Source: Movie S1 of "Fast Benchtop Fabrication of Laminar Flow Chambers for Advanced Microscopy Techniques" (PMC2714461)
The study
The authors describe hand-cut silicone rubber and glass flow chambers in which several solutions run side by side, and test whether the chambers suit fluorescence microscopy and optical trapping.

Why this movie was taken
It belongs to the optical trapping tests. There are no cells; everything is purified material in a four-input chamber, with beads, actin filaments and buffer supplied through separate inputs. The beads are 1 µm across, coated with neutravidin, and can be held in optical traps and moved relative to each other. The actin filaments carry biotin on about ten percent of their monomers, which can bind neutravidin, and are labelled with fluorescent TMR-phalloidin. The assay uses bright-field and epifluorescence microscopy; these greyscale frames appear to be epifluorescence, though the caption does not say so. Single panel. Frame interval, scale and flow direction are not given, and not every bright object in the field is identified by the paper.

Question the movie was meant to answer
Can trapped beads and an actin filament be manipulated in this chamber under flow, and how do they behave relative to each other?

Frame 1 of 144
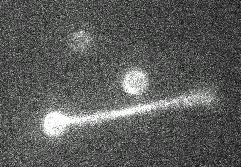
The parts here are a single actin polymer and neutravidin-coated beads. Actin subunits assemble into a helical, semiflexible filament, which TMR-phalloidin both stabilises and makes fluorescent. Biotin on about a tenth of the subunits gives it binding sites all along its length, so a neutravidin bead could grip it at an end or anywhere along its side, almost irreversibly on this timescale. The traps hold the beads, not the actin, so the filament can be steered only through a bead. The experiment asks whether beads and filament can be brought together and moved while fluid passes.

At the start, the filament appears tethered by one end to the lower bead, with its other end free. It extends several bead diameters, nearly straight, and grows fainter and wider toward the tip. That fits flow drag, since tension is greatest at the tether and vanishes at the free end, where thermal bending is least restrained; a tip tilting out of focus would look similar. Straightness alone does not prove flow, because phalloidin-actin is known to be stiff over roughly this length.

The second bead sits beside the filament, apparently unattached. The tethered bead's extra brightness may come from more actin bound to it. The dim third object is possibly a defocused bead.

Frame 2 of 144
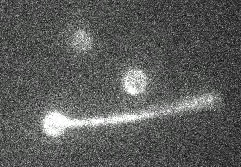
The filament flexes while its anchor holds. Between these frames its middle shifts away from the second bead by roughly a third of a bead diameter, while the tip barely moves sideways, turning a nearly straight polymer into a shallow bow. Thermal bending is probably enough: phalloidin-actin is known to have a persistence length of order 10–20 µm, so a filament several micrometres long should undulate this much. A small change in flow, or sideways drag, could also contribute, and two frames cannot separate them.

The stretch nearest the tethered bead also leaves at a slightly different angle, although that bead stays in place. A trap fixes a sphere's position but usually leaves it free to rotate, so the bead or its biotin–neutravidin attachment may be swivelling.

The second bead hardly moves as the gap beside it widens, which supports its being unattached to this filament. The bright patch on its near side is possibly a short actin fragment.

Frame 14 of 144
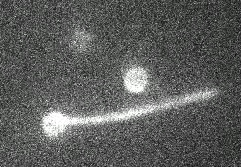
The filament keeps fluctuating about one preferred direction, without a lasting change. Its free tip wanders over a range of about half a bead diameter and returns, its bend switches between shallow forms, and the tethered end stays put. The outer stretch is sometimes crisp and sometimes smeared, once opening into a fan, so the tip is probably sweeping sideways within an exposure. This favours motion over steady defocus as the cause of the faint, broad tip in the first note.

The wander is small for such a polymer. A filament this long (about six bead diameters, so about 6 µm), held only at one end, should have a tip that roams by two bead diameters or more from thermal bending alone, given the known stiffness of actin, and further if its bead can rotate. Something is probably keeping it straight. Flow drag is the simplest candidate, because in other flow chambers faster flow aligns end-anchored actin and reduces its thermal fluctuations [PMC3181223]. A bundle stiffer than a single filament, or too short a recording to sample slow swings, could contribute.

The second bead stays close yet does not pin the filament, so no binding has occurred. In the last frame it steps about 0.1 bead diameter away, several times its usual jitter, so its steering may have begun. Its bright patch is now less distinct, which weakens the actin-fragment idea.

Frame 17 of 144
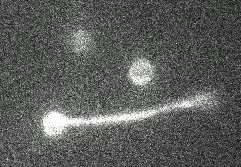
The second bead is now being moved relative to the filament, probably by its trap being steered. It shifts by roughly 0.4 bead diameter, obliquely away from the filament and toward the level of its free tip, with the largest step at the end. The tethered bead and the dim third object stay nearly in place, so this is not a shift of the whole field. Thermal jitter in a stiff trap is usually far smaller. A bead freed into flow would be expected to drift mainly along the filament's heading, if that marks downstream, but a loosely held bead cannot be excluded.

The filament does not follow: its outer part settles slightly the other way while the tip keeps smearing, within its earlier thermal range. This strengthens the case that no biotin–neutravidin link joins it to this bead. The bead also looks dimmer and more even, perhaps from a small focus change or bleaching.

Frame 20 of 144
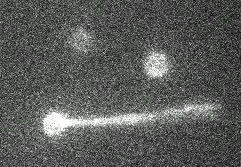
The second bead keeps travelling, probably carried by its steered trap. It advances in fairly even steps of about 0.2 bead diameter per frame, but its path turns: first obliquely away from the filament, then almost parallel to it, toward the level of the free tip. Because this later heading could also be downstream, direction no longer argues against drift, as the previous note suggested. The smooth turn at steady speed, while the dim third object stays put, still favours steering. Going outward and then along would bring the bead toward the tip without touching the filament, though the operator's aim is a guess.

The filament does not follow. Its outer part swings the other way by roughly a third of a bead diameter, alternately sharp and smeared, as thermal bending would produce, and the gap to the bead widens. An unbroken actin link or strong drag from the moving bead would pull it along, so the two still seem mechanically independent, while the first bead holds its end.

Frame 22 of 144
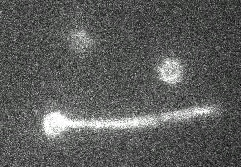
The operator now seems to be steering the second bead back toward the filament. The bead first advances almost parallel to the filament, then turns obliquely toward its outer part, covering about 0.3 bead diameter in each step. The separation narrows by roughly a quarter of a bead diameter, so the widening in the previous note has reversed. A bead drifting in steady laminar flow should keep to one streamline, so this turn across the filament's heading, while the first bead and the dim object stay put, strengthens the case for a moving trap.

The filament still shows no pull toward the approaching bead. Its middle sags slightly away and its outer part curves back, a shallow bow within its earlier thermal range; fluid pushed ahead of the bead might contribute a little. A clear gap remains, so neutravidin and biotin are not yet in contact. The approach probably aims at capturing the free end, but that is a guess.

The bead's rim now outshines its centre, which may reflect fluorescent material on its surface or a focus change.

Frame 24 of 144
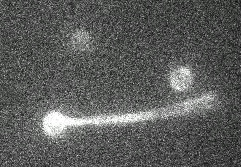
The second bead and the filament's outer part are now converging from both sides, but they have not visibly joined. The bead, probably still carried by its steered trap, moves obliquely toward the outer filament in steps of about a quarter to a third of a bead diameter. The filament pivots toward it about the tethered bead; most of the tip's swing, roughly half a bead diameter, comes in the last step. The visible gap shrinks to about half a bead diameter.

Such a swing, with a smeared outer stretch, is near the upper end of the earlier wander, so thermal bending or a slight flow change could explain it. Fluid pushed ahead of the bead should drive the filament away, which makes that earlier suggestion less likely to matter here. An invisible link cannot be excluded, but nothing bridges the gap.

The tip still extends beyond the bead, so contact now would probably begin on the filament's side, where biotin is also available. The bead's bright rim has become uneven, so it was not a stable feature.

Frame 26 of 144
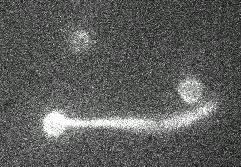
The second bead, still probably carried by its trap, has nearly reached the outer filament, and the filament is now bending away beneath it. The bead advances in two even steps of about 0.3 bead diameter. In the first, the filament's tip swings back by roughly 0.4 diameter. In the second, the tip holds level and looks sharper while the stretch before it keeps yielding, leaving a deeper bow that curves past the bead.

Retreat alongside the bead's advance fits fluid squeezed out ahead of it, so the previous note was too quick to discount that effect. Thermal bending could still produce a similar shape, and a steadier tip in one frame could be chance.

Only a narrow, dim gap remains near the tip, too small at this blur to exclude contact. A first biotin–neutravidin bond is therefore possible but not shown; the clearer test is whether the outer filament follows the bead's next moves. The first bead continues to anchor its end.

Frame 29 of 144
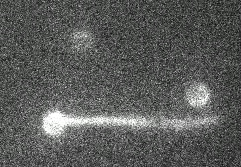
The second bead has come close to the filament without capturing it. Its probable trap carries it two more steps of about 0.2 bead diameter toward and along the outer filament, then nearly stops. As it stops, the filament swings away about its tether. The tip moves by roughly a third of a bead diameter, and a narrow gap reopens to almost half a diameter. This is the test set in the previous note: a biotin–neutravidin bond, very unlikely to break on its own this quickly, should have kept that stretch beside the bead, so firm attachment now looks unlikely.

The timing also weakens the squeezed-fluid explanation. At this scale viscosity dominates, so displaced flow should die almost as soon as the bead stops, yet the filament's clearest retreat comes then. Thermal bending, with the tethered bead perhaps swivelling, explains it better, though a flow change remains possible. The outer stretch fades as it straightens, probably from motion or tilt out of focus. Any brief touch evidently formed no lasting bond.

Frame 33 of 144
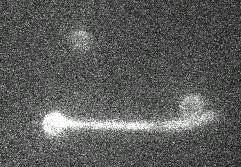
The filament and second bead now come into apparent contact, and capture becomes plausible. The bead first holds nearly still while the filament's outer part swings about half a bead diameter toward it, hooks around its near side, then overlaps its lower edge. With the bead parked, thermal bending probably made this encounter, bringing biotin on the actin within reach of neutravidin.

The bead then moves by about a third of its diameter, and slightly more in the next step, toward the filament and back toward the tethered bead. Travel against the filament's heading argues further for a steered trap over downstream drift. The outer filament shifts with the bead and stays in apparent contact, while its middle sags into a bow, as slack would produce if the two were joined. Simple pushing or thermal bending could look the same.

The second bead alone dims, so it may have moved in depth, and overlap need not mean touch. Pulling the bead away would be the decisive test.

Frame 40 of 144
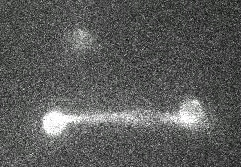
The filament's outer stretch now seems to be settling onto the second bead, making capture more likely, though still unproven. The bead moves about a third of its diameter into the filament, mostly early, then nearly parks. Through most of this time, the tip still projects past it, straightening, dipping and hooking back up as the middle sags, so thermal bending continues and any hold is loose or intermittent.

In the last step, the clear overhang is gone. The bead's filament-facing side brightens, leaving only a faint haze beyond it, as expected if TMR-phalloidin-labelled actin folded against the neutravidin surface and more biotins bound. The filament's blur is now broadest midway and narrow near both beads, resembling a polymer held at two points rather than a free-tipped one.

One frame cannot exclude a tip smeared by motion or bent out of focus over the bead. The span is not clearly under tension, and the bead has not yet been pulled away to test the bond.

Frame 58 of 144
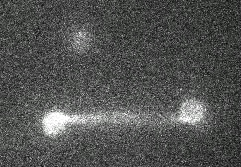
The filament now behaves like a slack polymer held at both ends, so capture by the second bead looks probable. Its middle first springs into a broad arch toward the dim third object, by roughly 0.35 bead diameter, then sags about as far the other way within a few frames, and afterwards blurs and makes smaller bends. Both beads stay parked throughout, and no clear overhanging tip returns. Earlier the motion grew toward a free tip; now it is greatest past midway and small next to both beads, while the outer end keeps meeting the second bead's filament-facing lower edge. Biotin–neutravidin links at each end would produce this.

Thermal bending probably drives it, since the bow changes sides instead of staying on one, as steady crossflow would make it. The midspan also swings and smears more than it did when the far end was free. That fits a loss of tension: drag pulling the free end outward would have kept the filament straight, whereas beads closer together than the filament's length leave the span slack. A weaker flow would act the same way, and the frames do not separate the two.

The second bead's bright patch has largely faded, so it was weak evidence for actin folded there. The adjoining stretch is also faint, most simply because it is sweeping during the exposures. Pulling the beads apart has still not been tried, so the bond's strength is unknown.

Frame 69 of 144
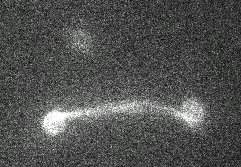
The filament keeps fluctuating as a slack polymer spanning two parked beads, and capture by the second bead remains the best reading. Its middle arches, falls back nearly straight, smears, then arches again by roughly 0.4 bead diameter, while its outer end keeps returning to the second bead's lower, filament-facing side. In the last arch it bends steeply down onto that side and seems to continue across the bead, as expected if biotins along a short stretch were bound, although mere overlap would look the same.

Such an arch needs only about 2% more contour than a straight span, so very little slack suffices. When the filament looks straight, that excess may lie in depth, or its end may slide or pivot. The changing angles at both beads suggest swivelling contacts.

The clear arches now favour one side, so the earlier argument against crossflow is weaker; bead orientation could also bias them. The stretch beside the second bead is distinct again, so its earlier faintness was probably motion or defocus, not bleaching. The bond is still untested by pulling.

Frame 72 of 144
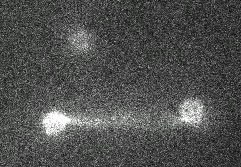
The slack filament gives up its arch while both beads stay parked. Its middle drops by about 0.6 bead diameter in total, fastest at first and then more slowly, ending near the straight line between its contacts or slightly beyond it. This resembles a bent polymer relaxing against viscous drag, but three steps cannot separate relaxation from random thermal motion.

Where the filament leaves the tethered bead, its bright root moves from the upper flank to the side facing the second bead. The bead's centre barely shifts, so it has probably rotated in its trap, the best support yet for the swivelling proposed earlier; pivoting at the bond alone could contribute.

The outer stretch loses its steep descent but still fades into the second bead's lower, filament-facing edge, with no tip seen beyond. The band across that bead is no longer distinct, which weakens the idea of a stretch bound along its surface. The broad, dim span probably reflects motion or slack bending into depth. Capture remains likely but untested.

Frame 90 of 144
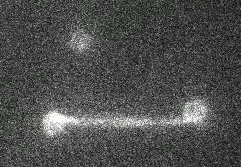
The filament keeps undulating between its two contacts, and its bow changes sides again. The slack first sags on the side away from the dim third object, deepest near the second bead, then flips into an arch of about half a bead diameter the other way, whose crest lies near the middle in one frame and nearer the second bead in the next. It flattens and blurs, makes a smaller arch, and ends straight one frame later. Such reversals fit thermal bending better than steady crossflow. Larger bows still lie more often on the dim object's side, so a weak bias from bead orientation or fluid cannot be excluded. Through sag and arch alike, the outer end returns to the second bead's lower, filament-facing edge, strengthening the case for a biotin–neutravidin attachment there.

At the end the span is unusually narrow and sharp. The second bead, parked until now, sits roughly 0.12 bead diameter farther from the tethered one, several times its jitter, so its position has really changed. That lengthens the gap between the beads by 2–3%, enough in principle to take up small slack. But most of the shift precedes the large arch, so tension is not established; a brief, in-focus straight fluctuation is equally plausible. The tethered bead's bright root moves back to its upper flank, consistent with renewed swivelling. A decisive pull is still missing.

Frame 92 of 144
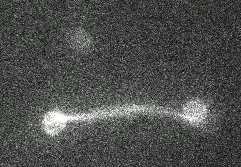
The filament springs back into an arch while both beads hold their places, so its straight shape in the previous note was probably a passing thermal fluctuation, not tension from the second bead's small shift. The bend first appears nearer the tethered bead. One step later the crest lies slightly past the middle, raised about half a bead diameter from the earlier line. This changing shape fits several thermal bending modes adding together, although a brief crossflow could also bow the filament. With the spacing unchanged, the needed 1–2% of extra contour was probably hidden in depth, or was supplied by swivelling or sliding at a contact.

At the second bead, a bright band returns along the lower face, first nearly level, then tilted down in line with the descending arch. That revives the idea of a bound stretch, probably swivelling with the bead, but actin merely overlapping it could look similar. A faint haze beyond might be a short free tail. Capture remains likely, still without a decisive pull.

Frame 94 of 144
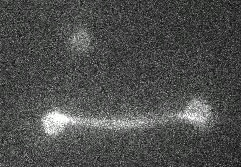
The filament has flipped its bow again, and the two ends behave like hinges. Its middle travels about 0.6 bead diameter, going from an arch through a broad, dim, nearly straight span to a shallow sag on the side away from the dim third object. The widening as it crosses the midline fits a polymer sweeping sideways within one exposure, so thermal bending remains the simplest cause, although a brief crossflow could also push it over.

Next to the second bead, the filament's slope reverses, from descending onto the bead to rising toward it, yet it still meets the same lower, filament-facing side. A biotin–neutravidin link there, with the bead or bond swivelling, would produce this. The bright band at that bead turns from tilted to nearly level, which fits such rotation, but overlap could mimic it.

The second bead sits roughly 0.1 bead diameter farther out. This exceeds its jitter of a few hundredths of a diameter while parked, and it adds to the earlier outward shift, so its trap is probably being eased away. The remaining sag shows that this has not pulled the filament taut, so the bond remains untested.

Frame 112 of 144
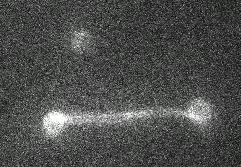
The filament is still a slack, hinged polymer, and it now bends in a less uniform way. It first sags by about a third of a bead diameter, flips into an arch with its crest nearer the second bead, then flattens. Afterwards it twice takes a shallow S-like curve, nearly level near the tethered bead but raised farther out, with a straight shape between. Uniform crossflow would bow the whole span one way, so these inflections strengthen the case for thermal bending modes adding together. Unequal angles imposed by swivelling beads could also contribute.

Meanwhile the second bead creeps outward by roughly 0.12 bead diameter, in small steps and well beyond jitter, so its trap is probably still being eased away. The later bends are smaller, as expected if the move removes slack, yet the returning curvature shows the span is not held firmly taut.

Throughout, the outer end keeps meeting the second bead's lower, filament-facing side even as that side moves, which favours a lasting biotin–neutravidin bond. A bright band often continues from that contact down across the bead, as a bound stretch would, and faint haze recurs beyond it, possibly a short free tail, though bead blur could look similar. Neither bead has yet been pulled decisively.

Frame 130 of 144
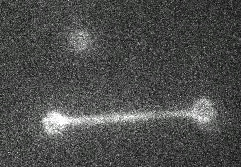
The filament is losing slack, because the second bead keeps being eased outward, probably by its trap. Over this interval that bead moves away in small steps, by roughly 0.15 bead diameter in total, while the tethered bead stays within its jitter. This lengthens the visible span by about 2–3%, comparable to the slack needed for the earlier large arches, and continues the steady outward creep of the preceding interval.

The filament still bends to one side, drops nearly level and straightens, but its midspan wanders less than half as much as before, within about 0.2 bead diameter of its mean line, and its blur shrinks. Tension would suppress thermal bending this way, and the last frame's narrow, nearly straight span fits a filament close to its full contour. Because the quietening lasts through the whole interval and keeps pace with the bead, a chance run of small fluctuations is unlikely.

The outer end keeps meeting the second bead's lower, filament-facing side as that bead retreats. This further supports a biotin–neutravidin link, though a gentle move is not a strength test. Haze below the bead remains ambiguous between a free actin tail and blur.

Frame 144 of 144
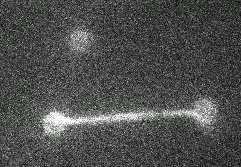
The filament now stays almost straight between its two holders. The second bead moves out by a last 0.1 bead diameter and then appears to stop, and the span stays narrow, as sharp as in the opening frames, wandering by no more than about 0.1–0.15 diameter instead of the earlier half-diameter swings. Taking up most of the slack would have this effect, because even slight tension suppresses thermal bending.

At the end the outer filament still crests gently, then turns down along the second bead's lower, filament-facing side. This bend recurs in several frames, as a short bound stretch lying across the bead would produce, with the haze beyond perhaps a free tail, though overlap and blur remain possible. Such a stretch would mean that the bead holds the filament along its side, not by its tip.

The sequence supports bead-by-bead manipulation and probable biotin–neutravidin capture of the filament by a second bead. Without a hard pull, the bond's strength remains unmeasured. These last frames say nothing about flow, because a span held at both ends would look straight with or without it; the better evidence is the restrained free end at the start.

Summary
A phalloidin-stabilised actin filament is a semiflexible polymer carrying many biotins, so a neutravidin bead can grip it almost anywhere. Traps hold the beads; the filament is handled through them. With no frame interval given, times are frame numbers.

At frame 1 the filament is held by one bead, with its outer end apparently free and wandering only about half a bead diameter. From about frame 14 to 36 the second bead moves outward, along, then back toward the filament, probably carried by a steered trap. A near approach at frames 26–29 does not capture it. The outer filament meets the bead from frame 31, and the free overhang disappears between frames 39 and 40. From frame 41 the filament bows from side to side between two hinge-like ends, as thermal bending of a slack polymer would produce. The second bead stays parked until about frame 76, then creeps outward by roughly half a bead diameter until about frame 137. Bending shrinks as it goes, and by frames 131–144 the span is nearly straight. The filament never breaks or visibly detaches.

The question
The movie answers this partly. Trapped beads and a filament can probably be manipulated together: the second bead turns toward the filament (frames 17–33) while the first holds its end. Before contact the two show no mechanical link (frames 17–29). Afterwards the filament's outer end stays with the second bead (frames 40–144), even as that bead moves outward (frames 77–137), so biotin–neutravidin capture is likely. Overlap could mimic attachment in single frames, but less easily for so long. No hard pull tests the bond.

Flow is not seen directly, but it is probable at the start. An unrestrained actin end of this length should roam by two bead diameters or more, yet in frames 1–13 its position scatters by only 0.1–0.2, and flow is known to align anchored filaments and quieten them [PMC3181223]. Stiffness alone is a poor explanation, since the same filament bends readily once slack, by about the amount expected of a single actin filament.

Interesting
Flow may have weakened as the filament was captured. Its heading turned by about 7° over frames 14–29, its midspan smeared far more from frame 41, and the solution's background glow fell by about 15% over frames 40–75, as it might if bleached dye were no longer replaced by flow. The second bead's approach, the slack, or a lamp or wash change could explain these separately. Low confidence; tracer particles or logged pump settings would test it.

The filament is probably held along its side, leaving a tail. It reached over a bead diameter past the later contact point before capture, and the bright band across the second bead and the downturn at frame 144 may be that stretch. It looks straight at frames 90 and 144, yet its visible span is about 8% longer at 144, far more than actin should stretch. Slack hidden in depth, bead rotation, or actin sliding or peeling off the bead could supply this. Moderate confidence; sparse labelling and three-dimensional tracking would test it.

Near approach did not ensure capture at frames 26–29, although biotins should lie only tens of nanometres apart on average. A depth mismatch, or neutravidin already occupied, could explain this. Low confidence; repeat approaches at controlled depth, with biotin-blocked beads as controls.

The ends appear to swivel: the tethered bead's bright root shifts (frames 69–90) while its centre stays put. Bead rotation or a flexible bond could do this. Moderate confidence; beads with an off-centre mark would separate them, and force–extension curves would show how hinging affects measured stiffness.

